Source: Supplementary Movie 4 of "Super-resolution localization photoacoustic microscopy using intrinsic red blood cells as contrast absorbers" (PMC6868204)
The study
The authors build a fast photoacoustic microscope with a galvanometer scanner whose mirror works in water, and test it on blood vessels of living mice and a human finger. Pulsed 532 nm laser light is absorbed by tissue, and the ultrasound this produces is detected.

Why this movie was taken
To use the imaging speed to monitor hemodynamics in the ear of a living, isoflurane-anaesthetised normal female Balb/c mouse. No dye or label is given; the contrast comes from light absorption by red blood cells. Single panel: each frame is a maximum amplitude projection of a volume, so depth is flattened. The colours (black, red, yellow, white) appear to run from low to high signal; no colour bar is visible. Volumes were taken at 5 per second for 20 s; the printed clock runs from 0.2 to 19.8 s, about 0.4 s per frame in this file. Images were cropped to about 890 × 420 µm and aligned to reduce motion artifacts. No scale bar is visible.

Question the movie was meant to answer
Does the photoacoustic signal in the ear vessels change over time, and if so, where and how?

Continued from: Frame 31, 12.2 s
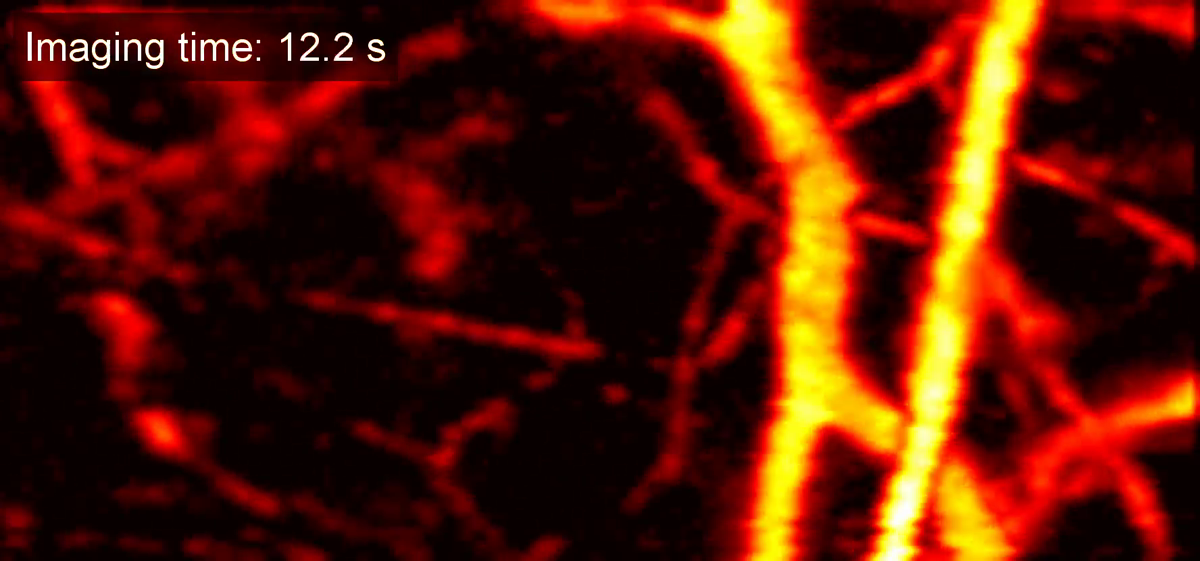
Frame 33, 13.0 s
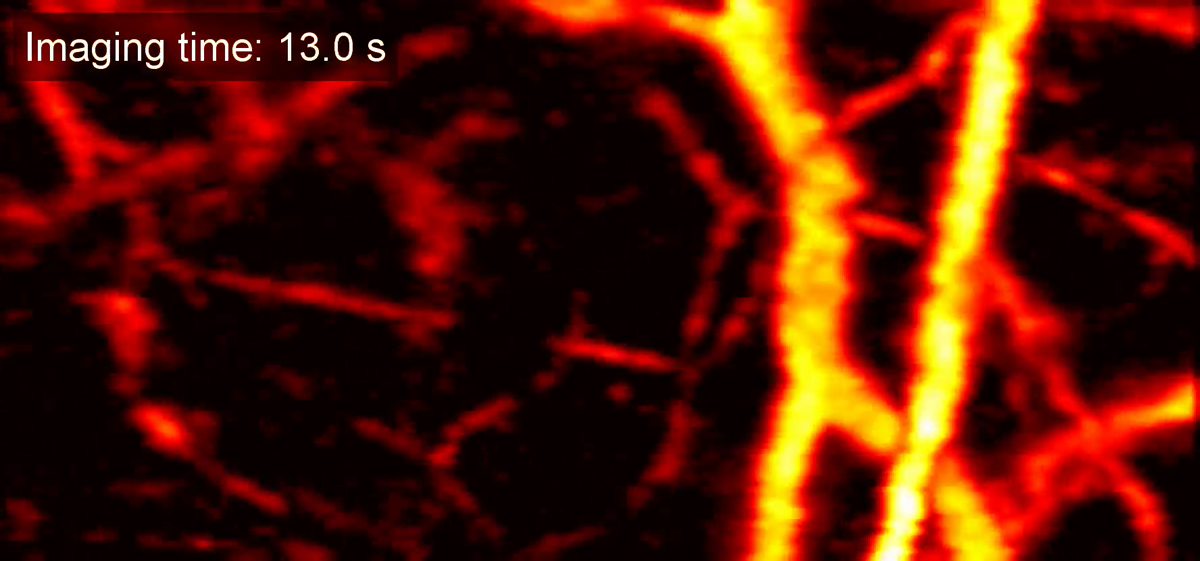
The junction beside the forking trunk releases a second train of red cells into the long capillary, so filling here is probably pulsed. The short arm had filled to the crossing by 12.2 s. At 12.6 s a new column extends roughly 65 µm beyond the crossing, and by 13.0 s it is about 95 µm long. This order supports the arm as the feeder.

Both trains travel away from the trunk, but unevenly. The older train's tail moves about 35 µm, then about 70 µm, while the new front gains only about 35 µm in the second step, so the plasma gap widens from roughly 30 to 70 µm. A faint side vessel meets the capillary near this gap and might add plasma, though faint tail cells dropping below detection would look similar.

The older train now reaches the distant patches, and the segment beyond them shortens as if cells ahead have moved on. At 13.0 s, the arm breaks into clusters and the descending capillary gaps near the crossing, so red-cell supply is thinning again. Both trunks stay full.

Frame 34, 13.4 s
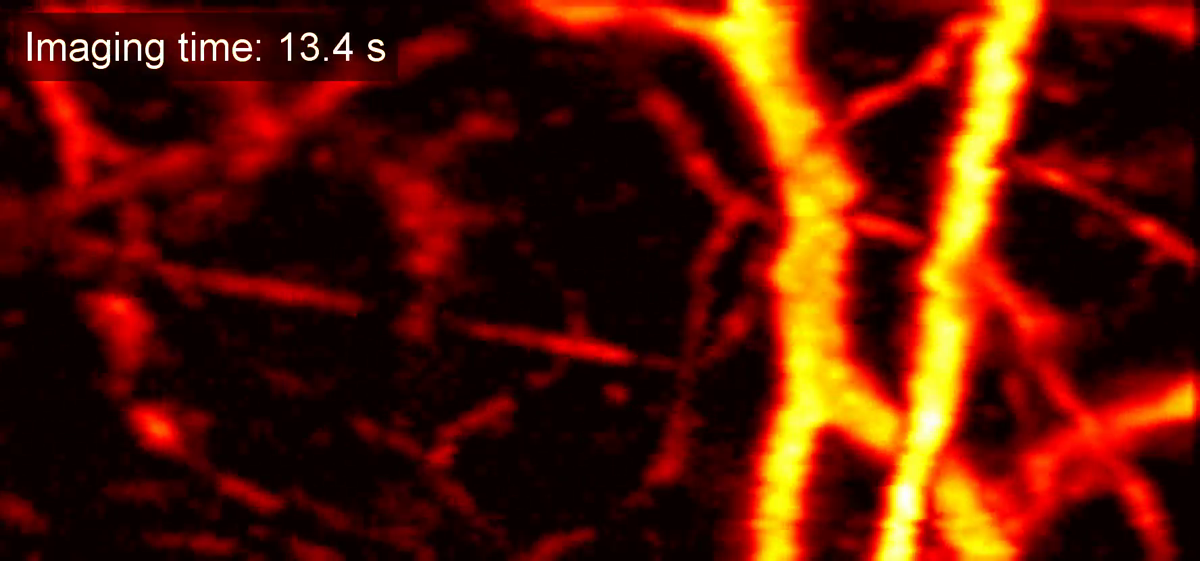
Red cells in the long capillary now advance faster, both trains moving together away from the forking trunk. The older train's tail moves about 70 µm and the new train's front about 80 µm in 0.4 s, close to 0.2 mm/s, roughly twice the pace at 11 to 12 s. The plasma gap between them is carried along at about 60 to 70 µm long. The gap has moved on past the faint side vessel without widening, which weakens my suggestion that this vessel adds plasma.

The new train, about 140 µm long, now trails only faint signal over the 35 µm back to the crossing. The feeding arm is also weak there, so a second plasma-rich stretch is probably entering, consistent with uneven supply at the junction.

Ahead, the older train shortens as its cells pass among the distant patches. Faint signal appears beyond them, perhaps those cells, but a nearby thicker vessel also turns diffuse, so focus may contribute. The trunks stay full.

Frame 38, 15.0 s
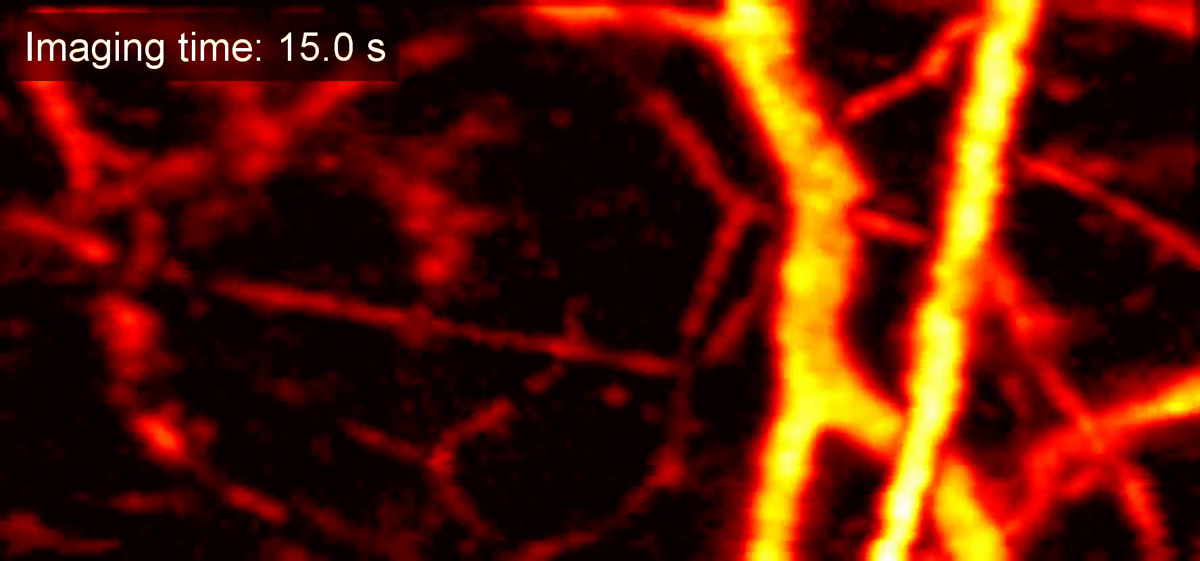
Red cells in the long capillary now cross the level of the distant patches, so blood probably passes them in one continuous vessel. The older train's tail keeps moving away from the forking trunk by about 45 µm per 0.4 s until 14.6 s. Over the same period, a segment in line beyond the patches fills from 14.2 s, and by 15.0 s its near end has pulled away. The new train follows, its front advancing about 175 µm in 1.6 s, averaging 0.11 mm/s and so slower than the burst at 13.4 s. Its steps are uneven, slowest before 14.6 s, while the plasma gap ahead of it persists.

The junction keeps supplying cells: the new column reaches back to the crossing and is about 340 µm long by 15.0 s. The second cell-poor stretch, seen just past the crossing at 13.4 s, did not open into a clear gap. It probably travels on within the column as a shallow dip, about 120 µm past the crossing by 14.6 s, so supply thinned without stopping. Its feeding arm reconnects at 14.6 s, then breaks up again. The descending capillary faintly joins the curved vessel below. Both trunks stay full.

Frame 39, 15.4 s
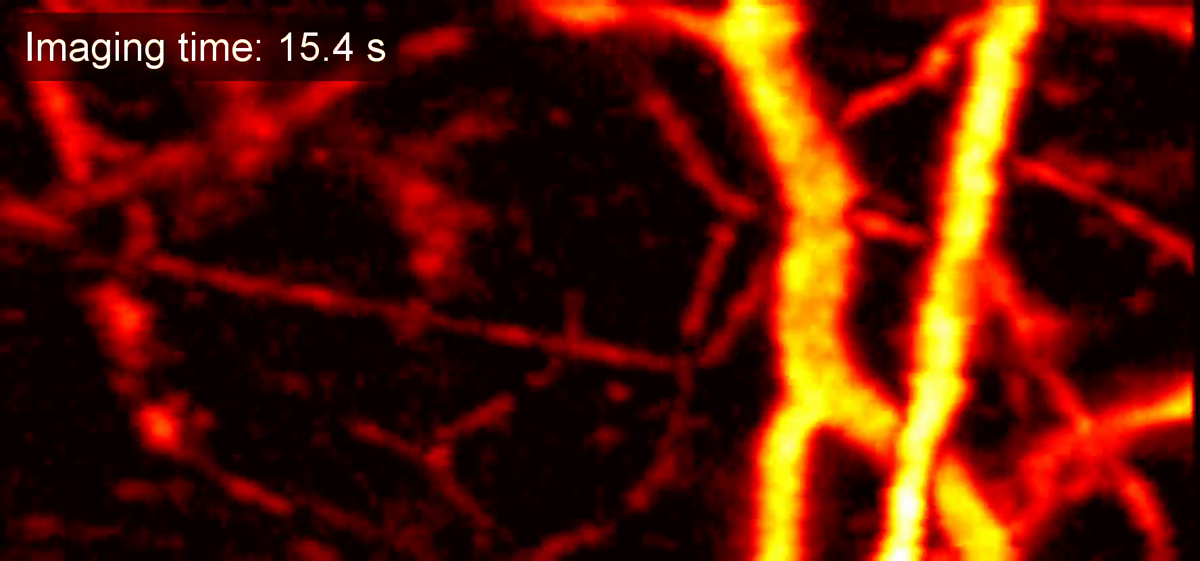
Red cells in the long capillary keep advancing away from the forking trunk, and the second train now takes the path the first one cleared. Its front moves about 40 to 45 µm in 0.4 s, near 0.11 mm/s, and reaches the level of the distant patches. The older train's tail recedes beyond the patches in line with it, by only about 25 to 30 µm after allowing for a small tissue shift. The plasma gap therefore shortens from roughly 70 to 55 µm. The leading cells may meet more resistance there, although weak tail signal makes its edge uncertain. Two trains in succession strengthen the case for one continuous vessel.

The junction still supplies this column, which reaches back to the crossing and is now nearly 400 µm long. The feeding arm is better connected, while the descending capillary is fragmented below the crossing and has a small break in its upper arm, changes within its usual fluctuation. Both trunks stay full.

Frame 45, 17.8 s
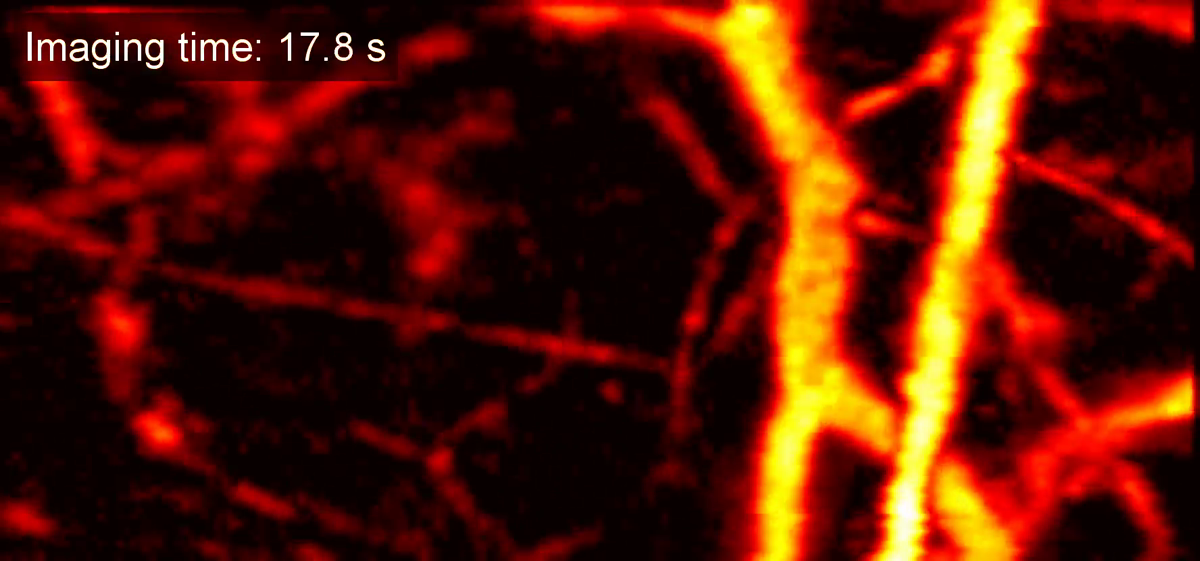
Red cells from the second train now probably occupy the long capillary well past the distant patches, so two successive trains have taken the same path. By 15.8 s red-cell signal bridges the plasma gap at the patches, and a fading remnant of that gap lies about 20 µm farther out, then about 30 µm beyond that at 16.2 s. From 16.2 s the segment in line beyond the patches is well filled, and by 17.0 s it extends toward the field edge. This strengthens the case for one continuous vessel. A weak stretch of roughly 30 µm beside the crossing vessel stays put from 16.2 to 17.4 s, so it is probably not travelling plasma. A local dip in depth or sparse cells would fit better. It is faintly bridged by 17.8 s.

Upstream, red-cell supply thins again: the feeding arm nearly fades by 17.4 s and returns only weakly, while the column ends just short of the crossing. The descending capillary still carries cells past the crossing, but its lower bend has faded.

Both trunks stay full. The forking trunk's middle and upper parts are about 14% dimmer than in the first 3 s, a decline built up gradually without narrowing. Its lower limb and the straight trunk keep their signal, so local focus or attenuation may be at work rather than fewer cells.

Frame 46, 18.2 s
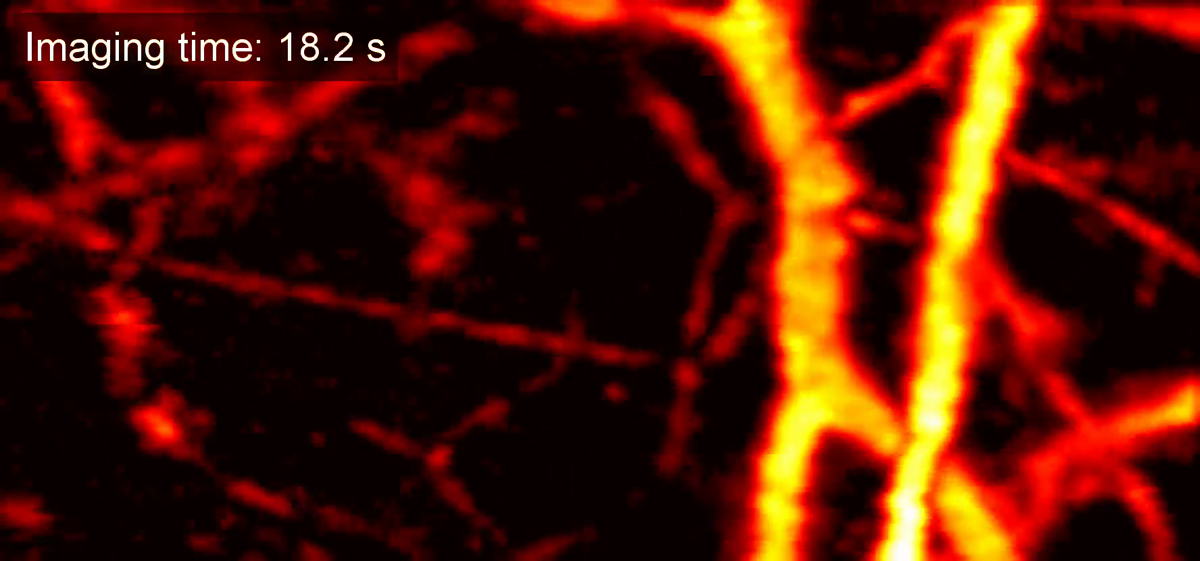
A new plasma gap is now entering the long capillary. The cell-poor stretch that occupied the feeding arm at 17.4 s had moved toward the crossing at 17.8 s, and at 18.2 s a gap of roughly 20 µm lies just past the crossing in the long capillary. The column ahead, filled from there to the distant patches, has been cut off much as happened before the second train. The vessels shift slightly in this interval, but only by a few micrometres, much less than the gap's roughly 40 µm advance.

The feeding arm regains a short cluster of red cells close to the crossing, and the descending capillary is slightly better filled just below it. No cells visibly enter the long capillary from either, so a third train is not yet established.

Both trunks stay full. The straight trunk's shifted, kinked outline fits tissue motion rather than constriction, and the wider trunk's midsection remains dimmer, still without a clear cause.

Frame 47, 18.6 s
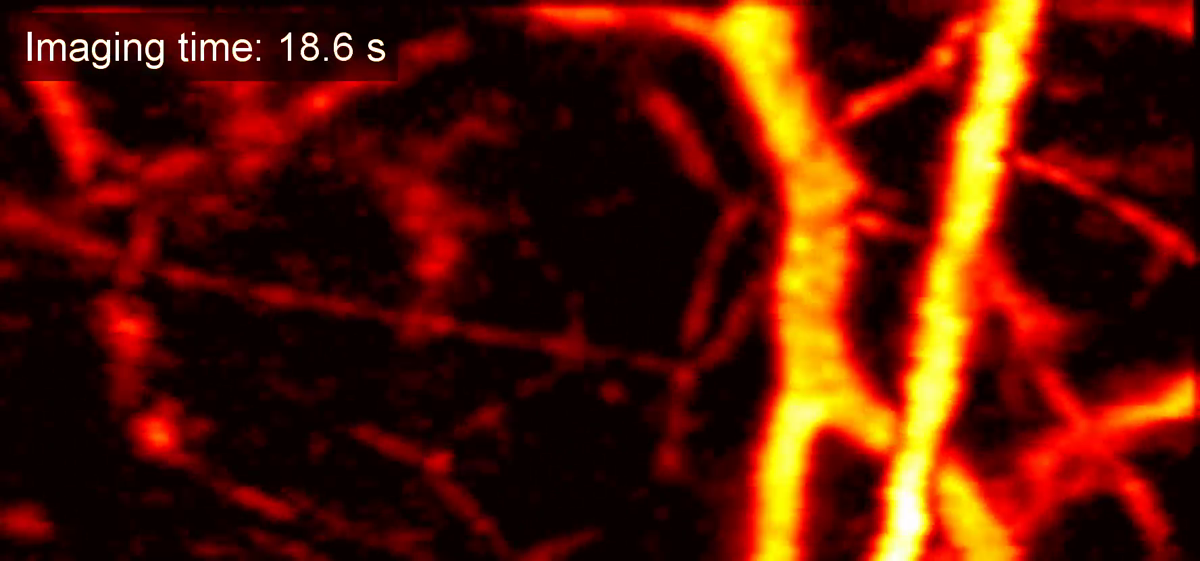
Red cells again join the long capillary to its junction, and they do so behind the plasma gap, which has moved on. Weak signal now spans the crossing, while the cell-poor stretch seen just past it at 18.2 s lies roughly 30 µm farther from the forking trunk. Over the same 0.4 s, the feeding arm changes from a short cluster to a thin thread running back toward the trunk. This fits the arm as the supply, with the first sparse cells of a third train probably entering from it. The gap is shallow here, thinned signal rather than complete darkness, and the rest of the column is slightly dimmer and more uneven, so the new front is only faintly drawn.

The descending capillary does not share this refilling: its upper arm is nearly broken partway to the crossing, and below the crossing it keeps only faint signal and a small cluster, within its usual fluctuation.

Both trunks stay full. The straight trunk's outline changes again without lasting narrowing, which supports tissue motion, and the wider trunk's midsection remains dimmer.

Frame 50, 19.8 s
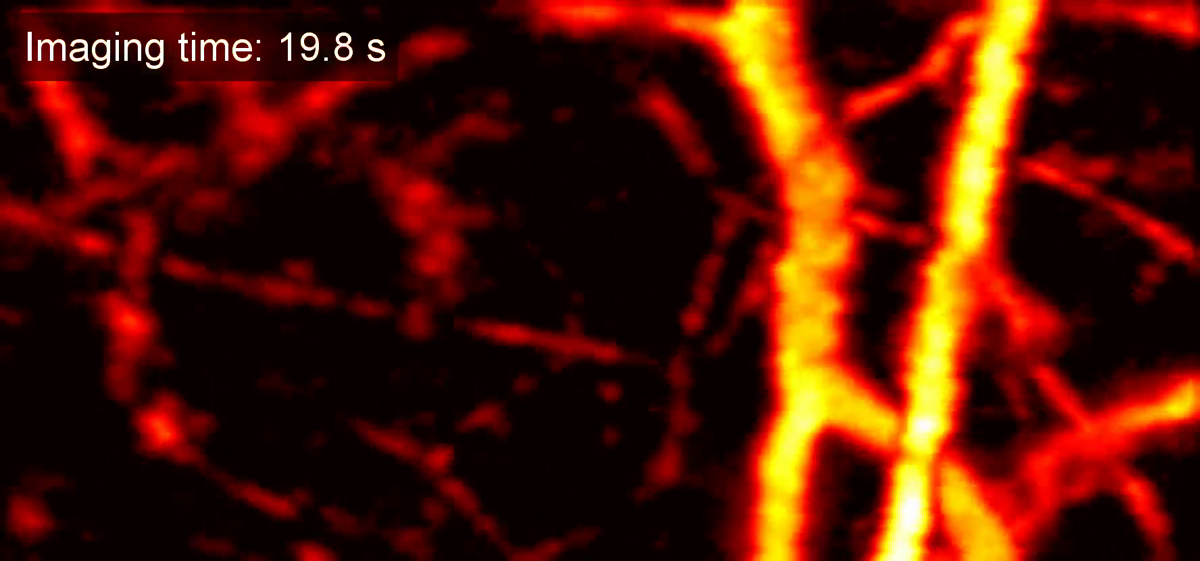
A third train of red cells now fills the start of the long capillary, following the first sparse cells seen at 18.6 s. At 19.0 s a denser cluster about 70 µm long reaches back to the crossing. By 19.4 s it is a 100 µm column whose front has moved away from the forking trunk, and the front gains another 55 µm or so by 19.8 s. From 18.6 s it averages about 0.12 mm/s.

The plasma gap ahead of it moves on as well, in step with the train. It is shallow at 19.0 s, deepens and widens to roughly 50 to 60 µm by 19.4 s, then shortens as the front advances faster than the tail ahead. That tail's edge is uncertain, because sparse trailing cells may drop below detection.

Red-cell supply then thins again: by 19.8 s the feeding arm ends short of the crossing, the descending capillary breaks there, and the new column's tail tapers. Plasma filling a shared junction would explain all three, though background signal also falls.

Both trunks stay full, so the rapid fluctuation is confined to the small vessels, most traceably as pulsed red-cell delivery through this capillary. The forking trunk's middle and upper parts end about 14% dimmer than they began, at unchanged width, while the straight trunk ends as it started.

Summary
Red cells deliver oxygen through the mouse ear's small vessels, and their hemoglobin makes the signal, so a dark stretch of an otherwise filled capillary probably holds plasma or very few cells. In the long capillary beside the forking trunk, such gaps travel away from the trunk. From 2.2 to 4.2 s they seem to step about 120 µm per sample, which would be 0.3 mm/s. From 7.8 s a gap can be followed outward at about 0.1 mm/s, and from 9.4 s the direction is plain. At 7.0 s, filling revealed a path of about 500 µm continuing past the distant patches. Plasma gaps passed through a short arm beside the trunk and into this capillary at 11.0 to 12.2 s and again at 17.4 to 18.6 s, so the arm probably feeds it. Trains of red cells followed, entering near 9.8, 12.4 and 18.6 s. The second briefly reached 0.2 mm/s at 13.4 s and came level with the patches by 15.4 s. Both trunks stayed full, but the forking trunk's middle and upper parts dimmed by about 14%.

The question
Yes, the signal changes over time, in two ways. The fast change is in the smallest vessels. The long capillary is nearly continuous at 7.0 s, split by a gap of about 90 µm at 11.0 s, refilled by 15.4 s and split again at 19.8 s. Ordered gap positions show red cells travelling rather than random flicker. The slow change is a decline in the forking trunk that begins near 4 s and reaches its oblique branch by about 9 s; a vessel in the far corner loses about a quarter. The straight trunk and the forking trunk's lower limb hold steady and no trunk narrows, so it is not a general loss of signal. Whether it reflects fewer red cells, or local focus or attenuation, cannot be told. Flow inside the trunks cannot be read from such uniform filling.

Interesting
1. Red cells enter the long capillary in trains at unequal intervals, about 2.6 and then 6 s apart. Uneven supply at the feeding junction could cause this, or arteriolar tone could vary. I am confident of the trains, but three entries cannot establish or exclude a rhythm. Minutes-long recordings with labelled red cells and plasma, with and without anaesthesia, would test it.

2. Flow in this capillary may have slowed from about 0.3 to 0.1 mm/s within the first 10 s. In mouse ear dermis, capillary red cells were measured below 0.1 mm/s and arteriolar ones above it [PMC6048163]. My confidence is low, because sampling every 0.4 s could join different gaps early on. Imaging this vessel alone at tens of frames per second would decide.

3. Red cells travel away from the forking trunk in the long capillary, and more slowly down the descending one, so this trunk may be an arteriole despite being wider. My confidence is low to moderate: the arm's origin is hidden by depth flattening, and the other trunk might supply it. Unprojected volumes, oxygen measurements at several wavelengths and flow direction in both trunks would decide.

